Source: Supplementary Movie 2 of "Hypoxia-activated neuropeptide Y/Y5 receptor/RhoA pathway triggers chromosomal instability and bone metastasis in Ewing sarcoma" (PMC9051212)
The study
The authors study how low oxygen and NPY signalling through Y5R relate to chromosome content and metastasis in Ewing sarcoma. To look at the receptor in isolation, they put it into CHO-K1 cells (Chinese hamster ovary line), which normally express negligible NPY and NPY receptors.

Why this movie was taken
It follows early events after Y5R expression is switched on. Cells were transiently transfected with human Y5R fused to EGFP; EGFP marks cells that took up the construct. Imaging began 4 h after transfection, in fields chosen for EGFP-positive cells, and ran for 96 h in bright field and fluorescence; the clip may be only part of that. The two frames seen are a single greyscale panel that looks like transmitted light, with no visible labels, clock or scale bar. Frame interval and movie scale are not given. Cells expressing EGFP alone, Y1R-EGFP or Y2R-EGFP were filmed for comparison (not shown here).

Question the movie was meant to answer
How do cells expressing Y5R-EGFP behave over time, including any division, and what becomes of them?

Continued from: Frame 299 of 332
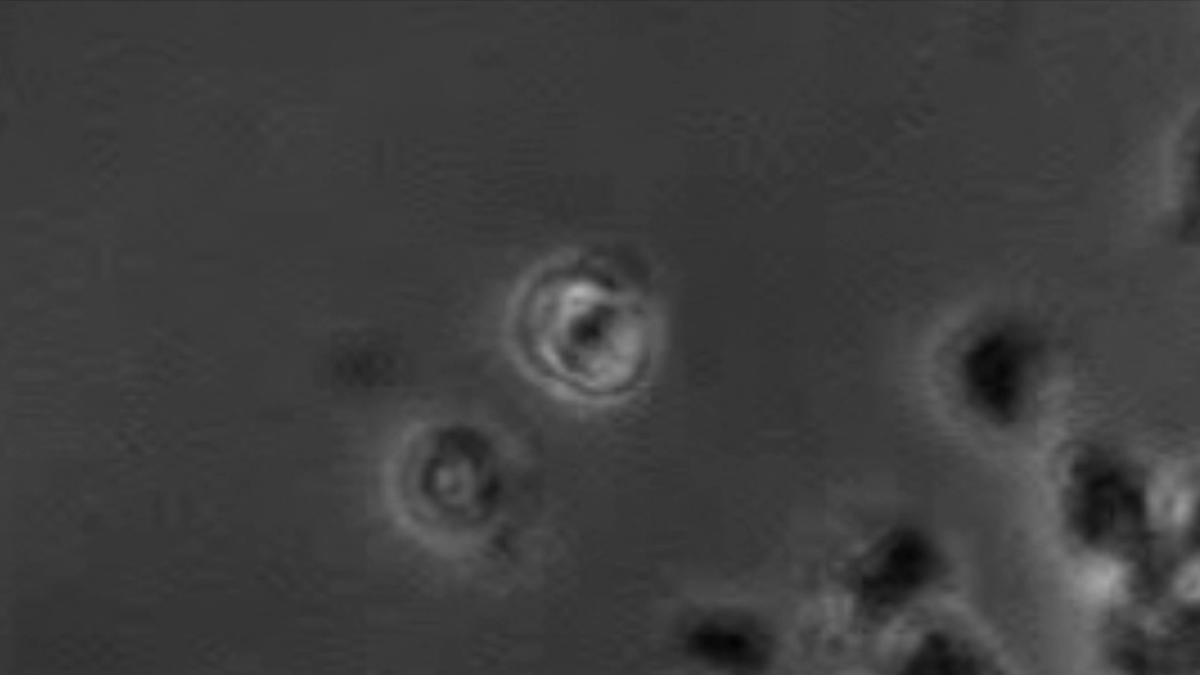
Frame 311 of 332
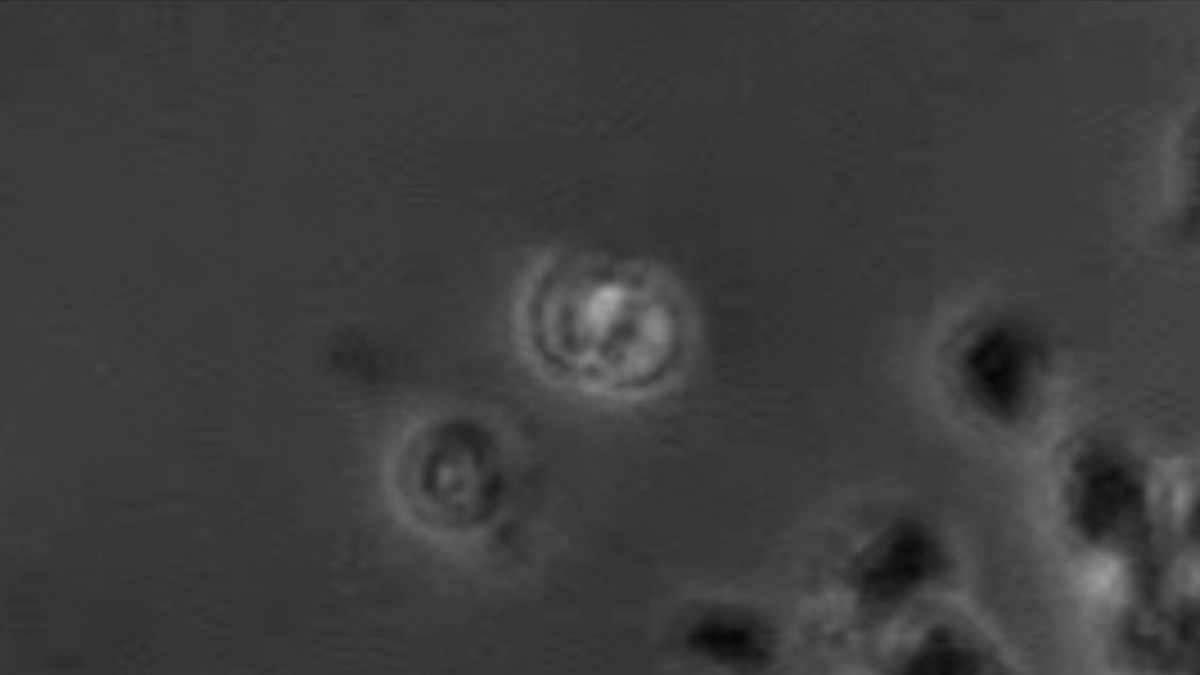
The upper body shows its two compartments again, so the single outline was probably an overlapped view of two cells. In one step at the start of the interval it moves sideways and widens, and its outline becomes two overlapping arcs that meet at a notch in the upper edge and a small kink in the lower rim. The bright and dark interior keeps much the same orientation, while a crescent of nested outlines is uncovered beside it. Two cells stacked along the viewing axis and now sliding partly apart would look like this, as would one cell cupping the other. This weakens furrow regression further. A fused cell with uneven cortical contraction, or one trying to furrow again, remains possible but less likely. The form then holds without further change, so its persistence is untested.

The dark cap is no longer distinct, probably because that part has rotated or retracted. The lower cell is essentially unchanged.

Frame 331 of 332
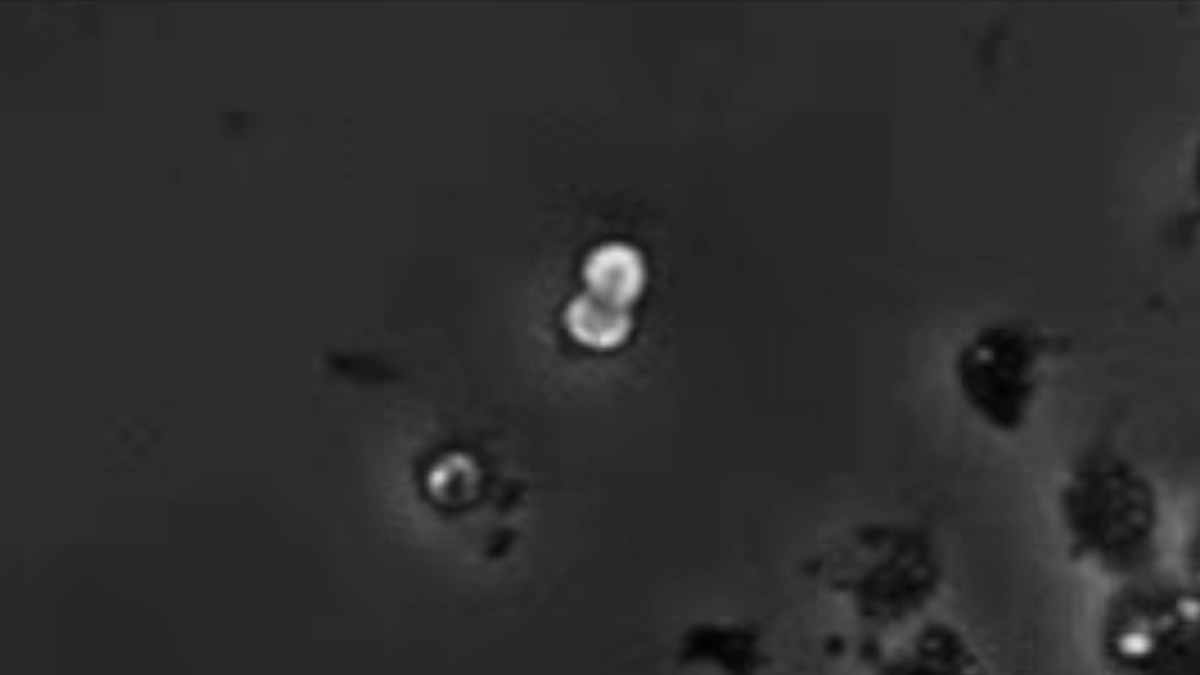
The upper body proves to be a doublet: two rounded lobes of similar size, joined at a deep waist, which argues strongly against lasting furrow regression. Early in the interval it swings back by about a quarter-turn and moves away from the lower cell, returning almost exactly to the single-looking oval seen at frame 277. The joined cells are therefore tumbling, with little hold on the substrate. Then the whole field, clumps included, comes into focus in one late step, so the sudden waist and apparent shrinkage are probably not new constriction. The lobes could be daughters with unfinished abscission or simply two adherent cells; a fresh furrow in one fused cell is less likely but not excluded. Both are round and refractile, and nothing here shows whether they are alive.

The lower cell is a small, refractile sphere beside two dark fragments, with a projected area less than half that of one lobe, which fits a shrunken, dying or dead cell. Defocus shaped its dark ring, but the neighbouring pair stayed bright under the same focus, so its earlier darkening was real. The clumps resolve into dark granular bodies that have kept their places, probably damaged or dead cells. No cell has respread, and completed division remains unproven.

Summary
CHO-K1 cells normally spread on their substrate, round up for mitosis, divide with an actomyosin ring and flatten again. Here the two followed cells begin rounded (frame 1), and neither is seen to respread. The clip holds 28 recorded images for about 12 frames each, with no clock, so times are frame numbers and every change is a step. The upper cell lengthens by about a third at frame 25, shows two unequal-looking compartments at 37 and two clear joined lobes at 61–71. By about frame 180 these look like two rounded cells with a dark boundary between them. From frame 193 to 253 they repeatedly flatten together and ease apart. At 277–299 they share one outline, but their internal pattern persists and turns by about a quarter-turn at 289; two compartments show again at 301–311. The pair swings back at 313, and frame 325–331, in better focus, shows a doublet with a deep waist. The apparent merging was therefore probably tumbling and overlap. The lower cell never divides; it loses its refractile interior in three steps (97, 109, 121), puts out a bleb-like extension at 133–145 and ends as a small sphere beside dark fragments, probably dead or dying.

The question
The movie answers this partly. The authors' caption calls it cytokinesis failure leading to cell death. A round body becomes a doublet that never separates or spreads through the rest of the clip, which fits cytokinesis that starts but is not completed. In the authors' Y1R-EGFP movie, by contrast, a rounded cell gives two daughters that flatten by the image after they appear. However, no chromosomes, metaphase plate or bridge are visible, and two adherent cells tipping into view could give a similar sequence, so division itself is not proven. Lasting furrow regression is not supported by frame 331. Death is best supported in the lower cell, which was not seen to divide (frames 97–145, 331); it is not shown in the doublet. EGFP is not readable here and one field cannot assign cause to Y5R. Chromosome content cannot be judged.

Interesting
First, the doublet stays joined without spreading from about frame 37 to 331. Y5R is known to raise active RhoA in CHO-K1 cells given NPY, and serum contains NPY (PMC7928066); RhoA also drives the cytokinetic ring, so excess or misplaced activity could disturb division. Alternatively, lost adhesion alone could stall it: fibroblasts held in suspension stop before abscission and mostly do not regress (PMC5823655). I am confident of the doublet but unsure of its cause. A RhoA-activity sensor with septin and midbody markers, a Y5R antagonist, and replating on fibronectin would separate these.

Second, the joined pair flattens, eases apart and tumbles (frames 193–313). Changing cortical tension or attempted engulfment may contribute, but weak attachment and tilt may explain much of it; my confidence is low. Three-dimensional imaging with labelled myosin and membrane, and mild myosin inhibition, would test this.

Third, the lower cell darkens before it blebs, and the dark spot at its edge from frame 25 lies on the side where the extension and the final fragments appear. Leakage and local blebbing during death is plausible, with moderate confidence. Annexin V, a caspase reporter and a membrane-permeability dye would test it, comparing Y5R-EGFP with EGFP-alone cells to separate receptor effects from transfection stress.

